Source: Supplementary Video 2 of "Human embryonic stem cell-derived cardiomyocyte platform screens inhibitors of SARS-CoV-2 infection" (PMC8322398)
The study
The authors differentiate human embryonic stem cells (H9 line) into cardiomyocytes, and expose them in 96-well plates to a lentivirus carrying the SARS-CoV-2 spike protein. They use this to study viral entry and to test candidate entry-blocking compounds. The pseudotyped virus is HIV-1 based and makes GFP in cells it enters; it is not live SARS-CoV-2.

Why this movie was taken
It is one of a set of five checking the state of the cultures. Here the cells were given 50 µL of spike-pseudotyped lentivirus; companion movies show 25 µL and 100 µL, a control virus carrying VSV-G instead of spike (100 µL), and cells given no virus. Cultures had been kept until robust beating was established before use. Single brightfield view of a dense culture; there is no fluorescent channel, so GFP is not shown and the colour is not a marker. No clock or scale bar is printed; frame interval, scale and time since virus addition are not stated for this movie.

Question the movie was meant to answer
What is the contractile behaviour of the cardiomyocytes after exposure to this dose of virus, and how does it compare with the control conditions?

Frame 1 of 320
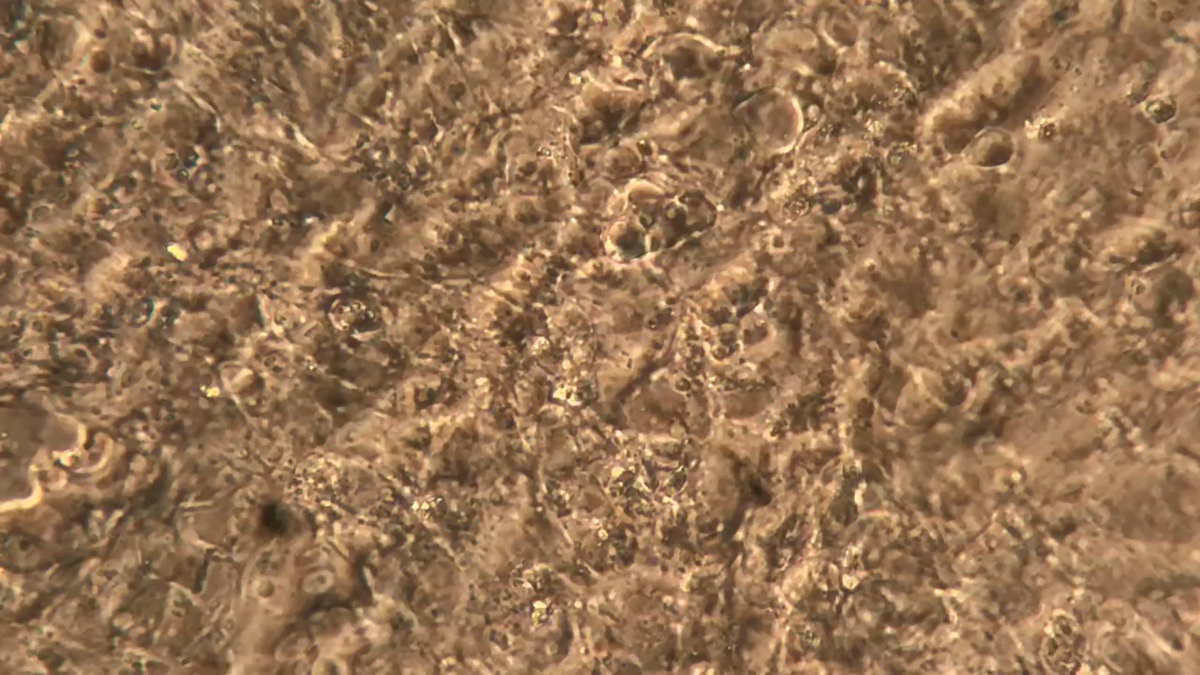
These are cardiomyocytes made from human embryonic stem cells, packed into a dense and apparently multilayered sheet with few clear cell borders. In such cultures, immature cardiomyocytes depolarise spontaneously. Calcium entering through L-type channels releases more calcium from the sarcoplasmic reticulum, sarcomeres shorten, and gap junctions pass the excitation on, so neighbouring cells tug the sheet together. Non-myocytes are often present too, but brightfield cannot identify them.

The added lentivirus carries spike, which in other work binds ACE2 and drives membrane fusion after cleavage by surface or endosomal proteases. It delivers a GFP reporter rather than a replicating coronavirus, so the test is whether exposure and entry leave excitation and contraction intact. Infected cells cannot be picked out here.

At this moment the tissue is still a continuous, attached sheet, with elongated ridges running obliquely that are probably bundles of aligned cells. Rounded bodies and granular, refractile clusters lie on or in it; some are probably dying cells or debris, common in long-kept cardiac differentiations, and cannot be blamed on the virus without the no-virus culture. There is no widespread detachment. One still cannot show whether the cells are contracted, relaxed or quiescent; displacement that recovers in later frames would reveal beating.

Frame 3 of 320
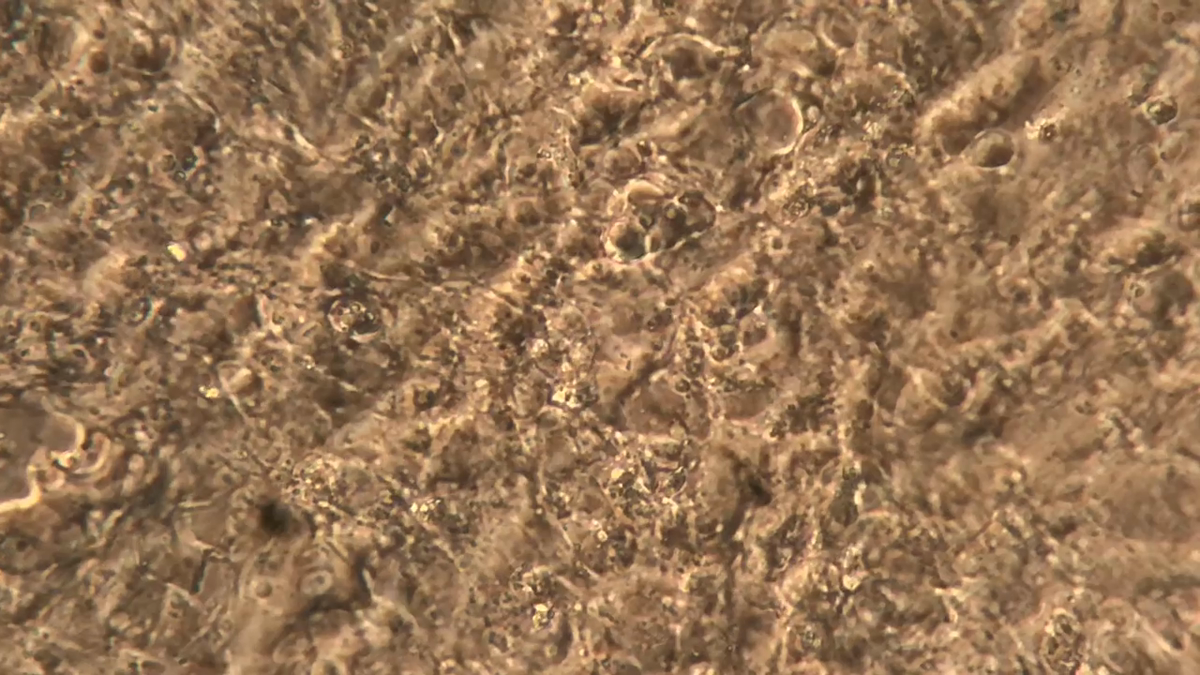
Part of the sheet is already moving, while the tissue beside the ridge is still near rest. Over these two frame steps the folded margin and the refractile granule above it creep outward, away from the middle of the sheet, by about one twenty-fifth of a rounded cell's width. The rounded cells beside the thick oblique ridge are not pulled toward the middle, and the vesicle-filled cluster hardly moves. The bright granular clump below that cluster slides a similar small distance, at right angles to the margin's path. Such uneven shifts mean the tissue is deforming a little, rather than being carried along whole.

The simplest reading is that cells near or beyond the margin have begun to shorten before those near the ridge. Slow recoil left over from an earlier contraction would look similar, so this is not yet proof of a beat.

Beside the ridge the myocytes are probably between beats. In spontaneously active immature cardiomyocytes, this is when calcium is pumped back into the sarcoplasmic reticulum or out of the cell, crossbridges are detached, and the membrane drifts toward threshold. So few frames, with no stated interval, say nothing yet about an effect of the spike-pseudotyped virus.

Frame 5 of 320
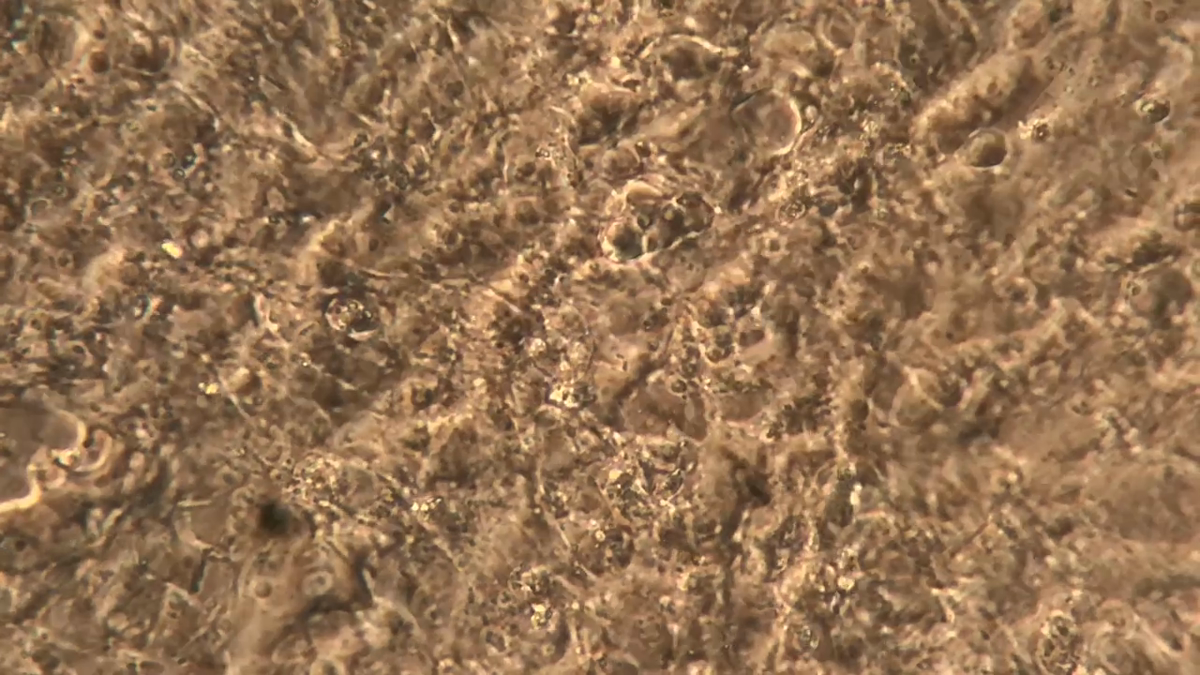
The cardiomyocyte sheet is now moving strongly, most simply read as the rising phase of a beat. The rounded cells at the end of the thick oblique ridge and the small granular bodies near them slide toward the middle of the sheet over both frame steps, by about one-seventh of a rounded cell's width. On the opposite side, the granule above the folded margin is pulled further outward, away from the middle, by a smaller distance. The margin itself moves least and has stopped creeping outward. This uneven displacement means the sheet is deforming, so a stage shift or camera jolt alone is a poor explanation.

Probably an action potential has reached coupled myocytes, calcium has risen, and crossbridges are shortening sarcomeres. The outward pull on the margin side could come from cells shortening nearer the edge of the field, stretching their neighbours. The shortening cells cannot be identified directly, since non-contracting neighbours are dragged along. Relaxation from a held contraction would look similar; return to the starting positions, and repetition, would establish beating. At least some mechanical activity seems to persist after virus exposure.

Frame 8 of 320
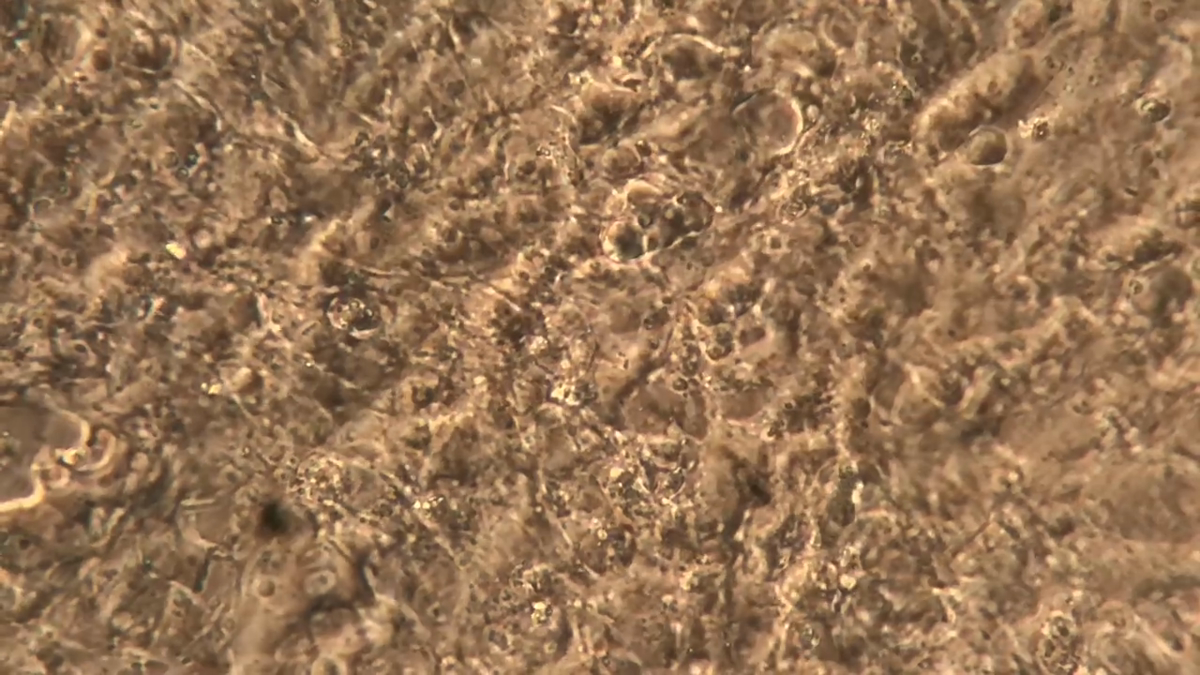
The beat peaks and turns over within these three frame steps. The rounded cells beside the oblique ridge reach their furthest point at frame 6, and by frame 8 have slid about a quarter of the way back. The folded margin swings toward the middle of the sheet, passes its starting place and reaches its own furthest inward point at frame 7. The granule above it comes back from its outward position, so most of its inward travel is recovery rather than a new pull. The vesicle-filled cluster, near the centre, shifts little. The two sides of the sheet are therefore drawn toward one another at the peak.

Probably crossbridge force is being balanced by the elastic pull of matrix and attached neighbours, and falls as calcium is cleared near the ridge. The margin's outward and then inward movement within one beat need not mean two excitations. In other stem-cell-derived cardiomyocyte sheets on rigid plastic, regions show multiphasic motion despite identical action potentials, because stronger or differently anchored cells stretch their neighbours [PMC9299844]. Return has only begun, so a complete beat after virus exposure is not yet shown.

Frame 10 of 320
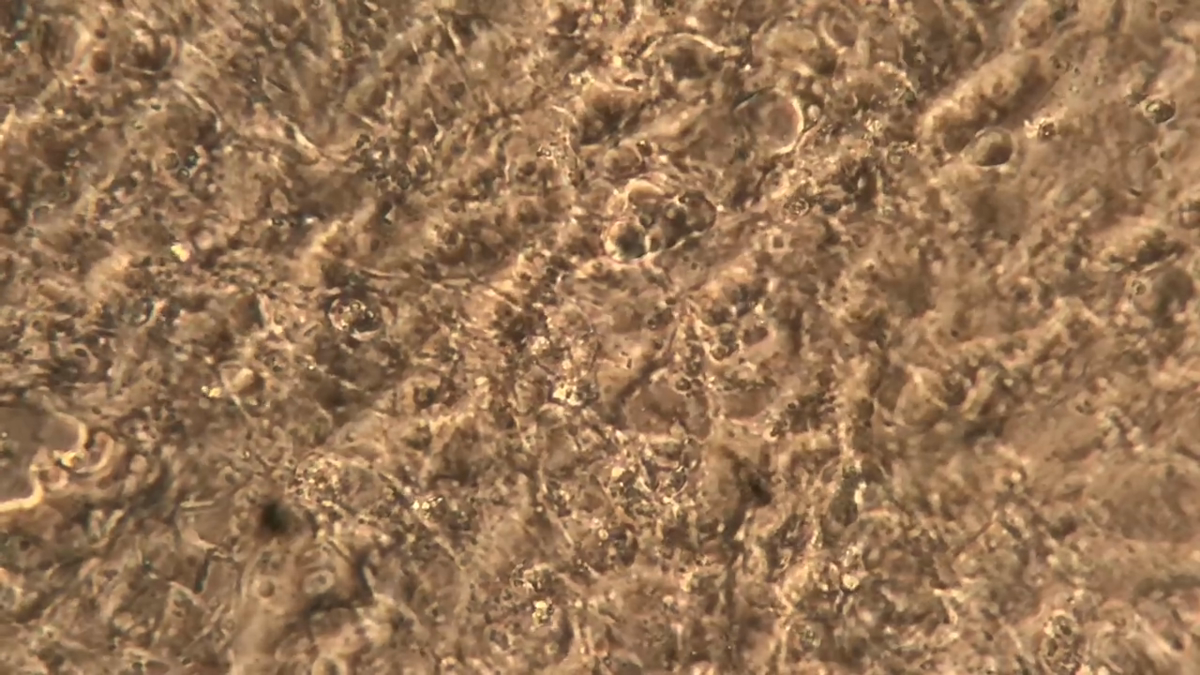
The ridge side of the sheet relaxes almost fully. The rounded cells and granular body beside the thick oblique ridge slide back away from the middle, slowly at first and faster in the second step, and by frame 10 are practically where they started. The folded margin slides the opposite way, outward, giving up its inward pull. Both sides therefore recoil from the middle at once, so this is deformation relaxing and not the whole field moving.

Probably SERCA and sodium-calcium exchange are clearing calcium, crossbridges are detaching, and stretched matrix and neighbours recoil the tissue. The granule above the margin still moves inward and ends just past its starting place. It was displaced outward earlier in the beat and began returning before the ridge did, so its inward movement is the last part of its own return. Tension redistributing between regions as they relax would explain it without late excitation there.

One pull and one return are now complete at the ridge, which strengthens the case for a beat after virus exposure; repetition is still needed.

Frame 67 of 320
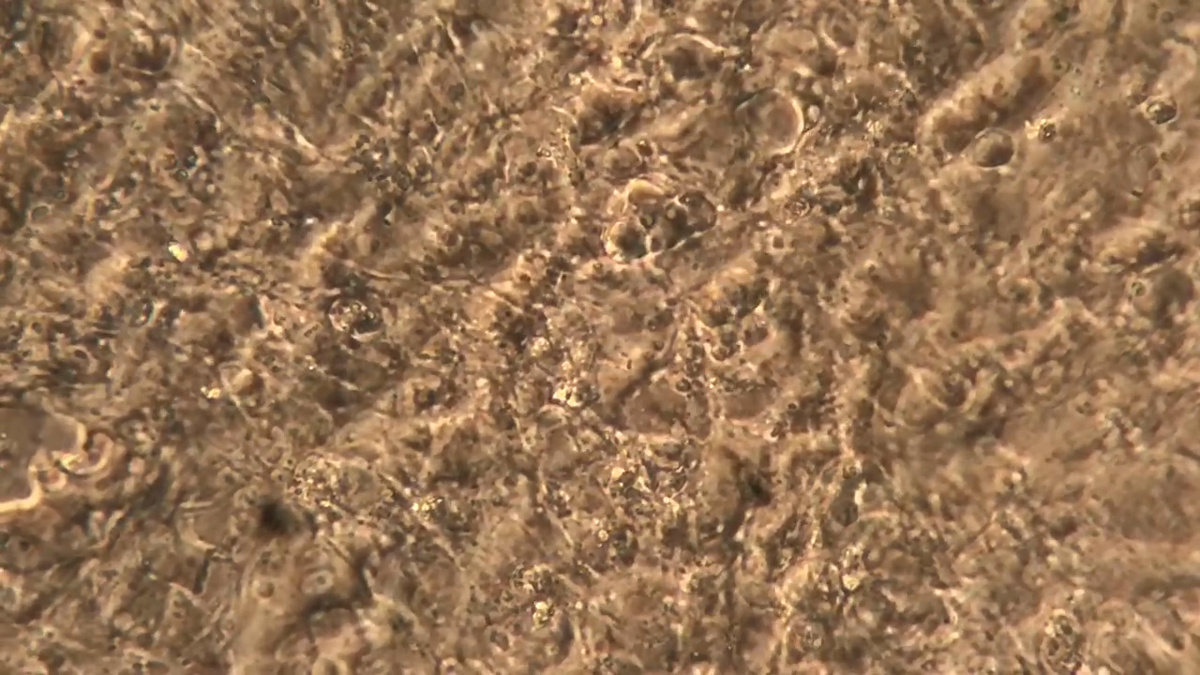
The cardiomyocytes are beating repeatedly, which supplies the repetition missing from the first episode. Seven contractions have now passed, about 9.4 frames apart. In the latest cycle the rounded cells and granular body beside the thick oblique ridge are drawn toward the middle of the sheet, hold briefly near the furthest point, and slide back. The direction matches the first pull, so the earlier reversal is now best read as true relaxation. The folded margin swings about 60% as far, going outward first and then toward the middle while the ridge is still pulled in.

A recurring pull along one path suggests that excitation recurs in the same coupled myocytes. Probably spontaneous depolarisation, from pacemaker current and rhythmic calcium release, starts each beat, and recoil of stretched matrix and neighbours resets the tissue; the origin of the beat cannot be seen.

Between beats, landmarks return nearly to place, without new detachment or rounding. Contraction and relaxation therefore persist after this virus dose, but any change in rate or force, and its cause, requires the control cultures.

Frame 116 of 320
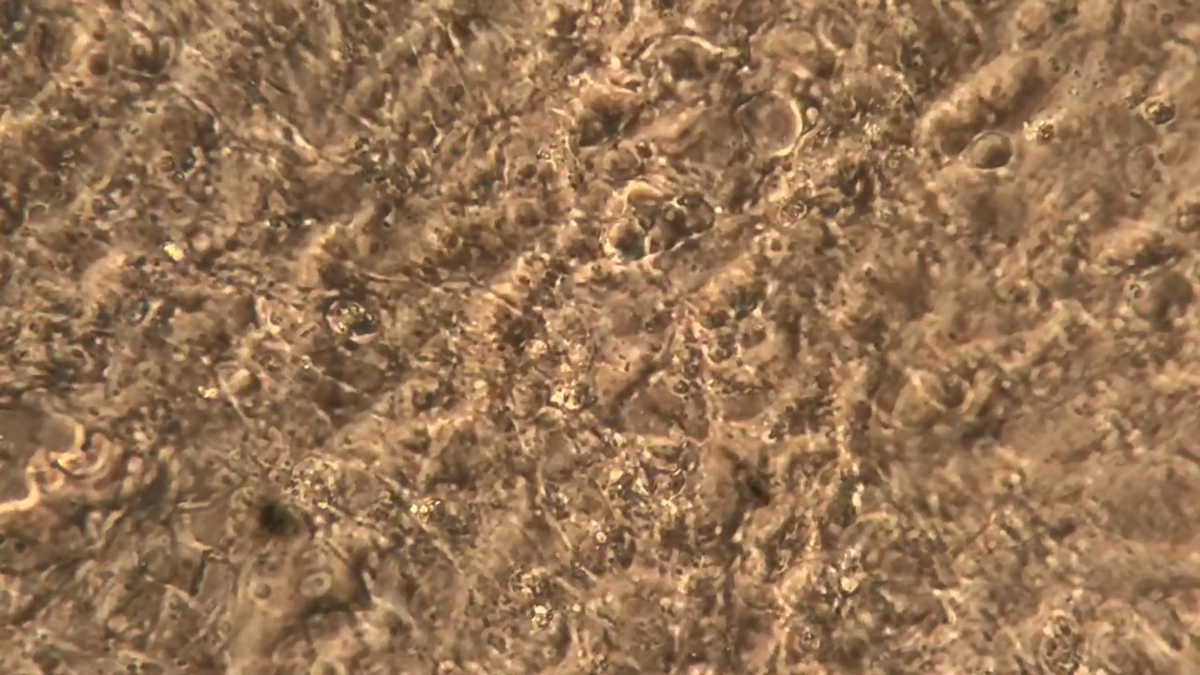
The cardiomyocytes are still beating, with no visible loss of contraction since the earlier cycle. The rounded cells beside the oblique ridge are again drawn toward the middle of the sheet, pause briefly, slide back a little more slowly, and by the last frame are starting inward again. This cycle takes about nine frames with only a short rest. That suggests spontaneous depolarisation promptly follows calcium clearance, but without a frame interval it gives no beat rate.

The bright granule above the folded margin runs ahead of the ridge. By the last frame it has completed most of its outward excursion, while the ridge has covered only about a quarter of its inward one. Motion on the margin side leads by about a frame. Earlier excitation there is one explanation, but in other cardiomyocyte sheets the order of contraction does not always follow the order of excitation [PMC7511828], and stronger shortening near the edge could also start the movement sooner.

The folded margin, central cluster and ridges keep their arrangement, with no new rounding or detachment. Excitation-contraction coupling therefore continues in this virus-exposed culture over the short recording, though infected cells remain unidentified and slower effects untested.

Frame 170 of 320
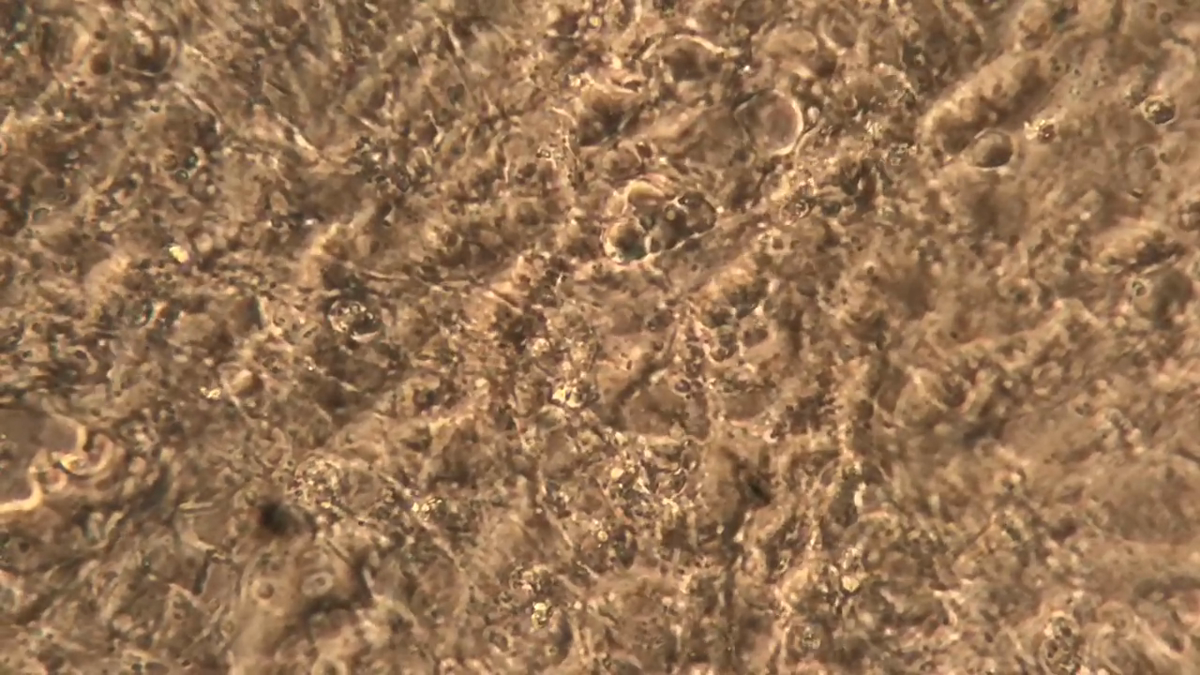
The cardiomyocytes keep beating in the same pattern as before. From their relaxed place, the rounded cells beside the oblique ridge are drawn toward the middle of the sheet over about four frames, reach their furthest point, and return over about the next four. Eighteen contractions have now passed at the ridge, each 9 to 10 frames after the last, with none skipped, so spontaneous excitation and calcium cycling remain regular. Taken over many beats, the return is slightly slower than the pull, but the difference is well under one frame and easily hidden in a single cycle.

The bright granule above the folded margin is also moving inward as the ridge relaxes, and is well ahead of it: it has made most of its return while the ridge is still nearer its furthest point than its rest. The margin side therefore both starts and recovers first. This fits excitation or shortening beginning there, with passive recoil toward the middle as a further contribution.

The ridges, vesicle-filled cluster and folded margin keep their arrangement, without obvious new detachment. Mechanical activity is sustained at this virus dose, but its normality depends on the controls.

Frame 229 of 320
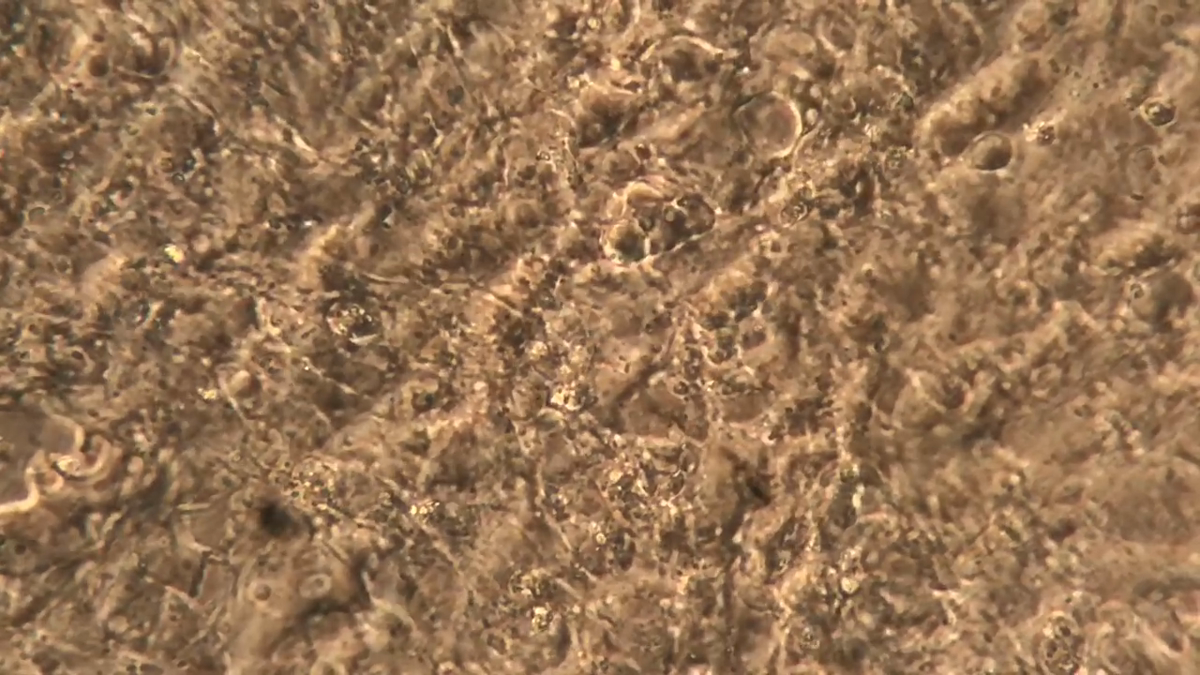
The cardiomyocytes are still contracting and relaxing with little change in rhythm, so excitation and calcium cycling appear sustained in this virus-exposed culture. The rounded cells beside the oblique ridge are pulled toward the middle of the sheet, drift back over about four frames, rest for one or two, and start inward again by the last frame. The beat interval is still about 9.4 frames, and the excursion, about one-fifth of a rounded cell's width, has not declined.

The return is only slightly slower than the pull, and this relation holds from beat to beat; apparent differences between sampled cycles come from having so few frames in each. Slower return would fit calcium reuptake and crossbridge detachment lagging behind rapid activation.

The granule above the folded margin is again well into its outward excursion as the ridge starts inward. This repeats the lead of the margin side, so motion sweeps from there toward the ridge in each beat, by early excitation or by stretch between regions. The sheet shows no obvious new rounding or detachment. Whether this virus changes rate or force still depends on the controls.

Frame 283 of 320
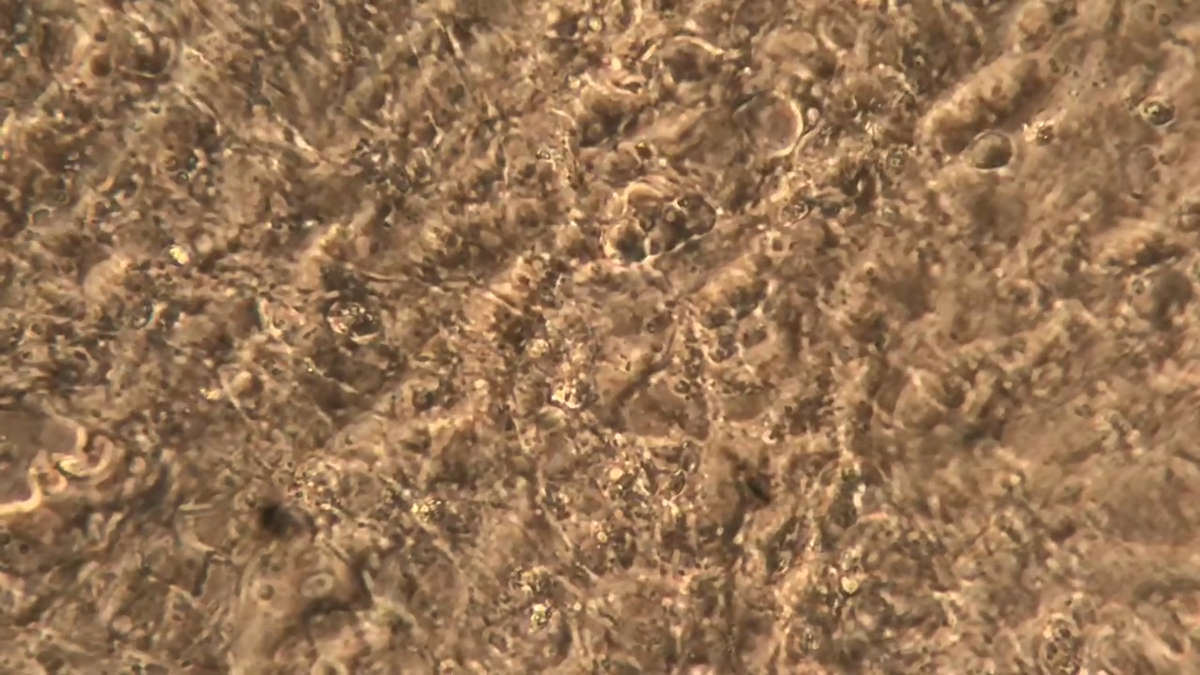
The cardiomyocytes continue to relax almost fully between beats, so the sheet is not gradually locking into contracture. The rounded cells beside the oblique ridge stay near their relaxed place for about two frame steps, are drawn quickly toward the middle of the sheet, and reach their furthest point about three frames later. They then slide back a little more slowly and are nearly home by the last frame. The beat interval remains 9 to 10 frames, with the same short rest between beats as before.

Calcium removal and passive recoil probably still finish before the next spontaneous depolarisation. The granule above the folded margin is already back at its relaxed place, slightly inward, while the ridge is still relaxing. The margin side thus again completes its cycle first, fitting earlier excitation there or mechanical interaction between the regions.

The ridges, vesicle-filled cluster and folded margin keep their arrangement, without obvious new rounding or detachment. Beating is sustained in this virus-exposed culture; comparable rate and force remain to be shown against the controls.

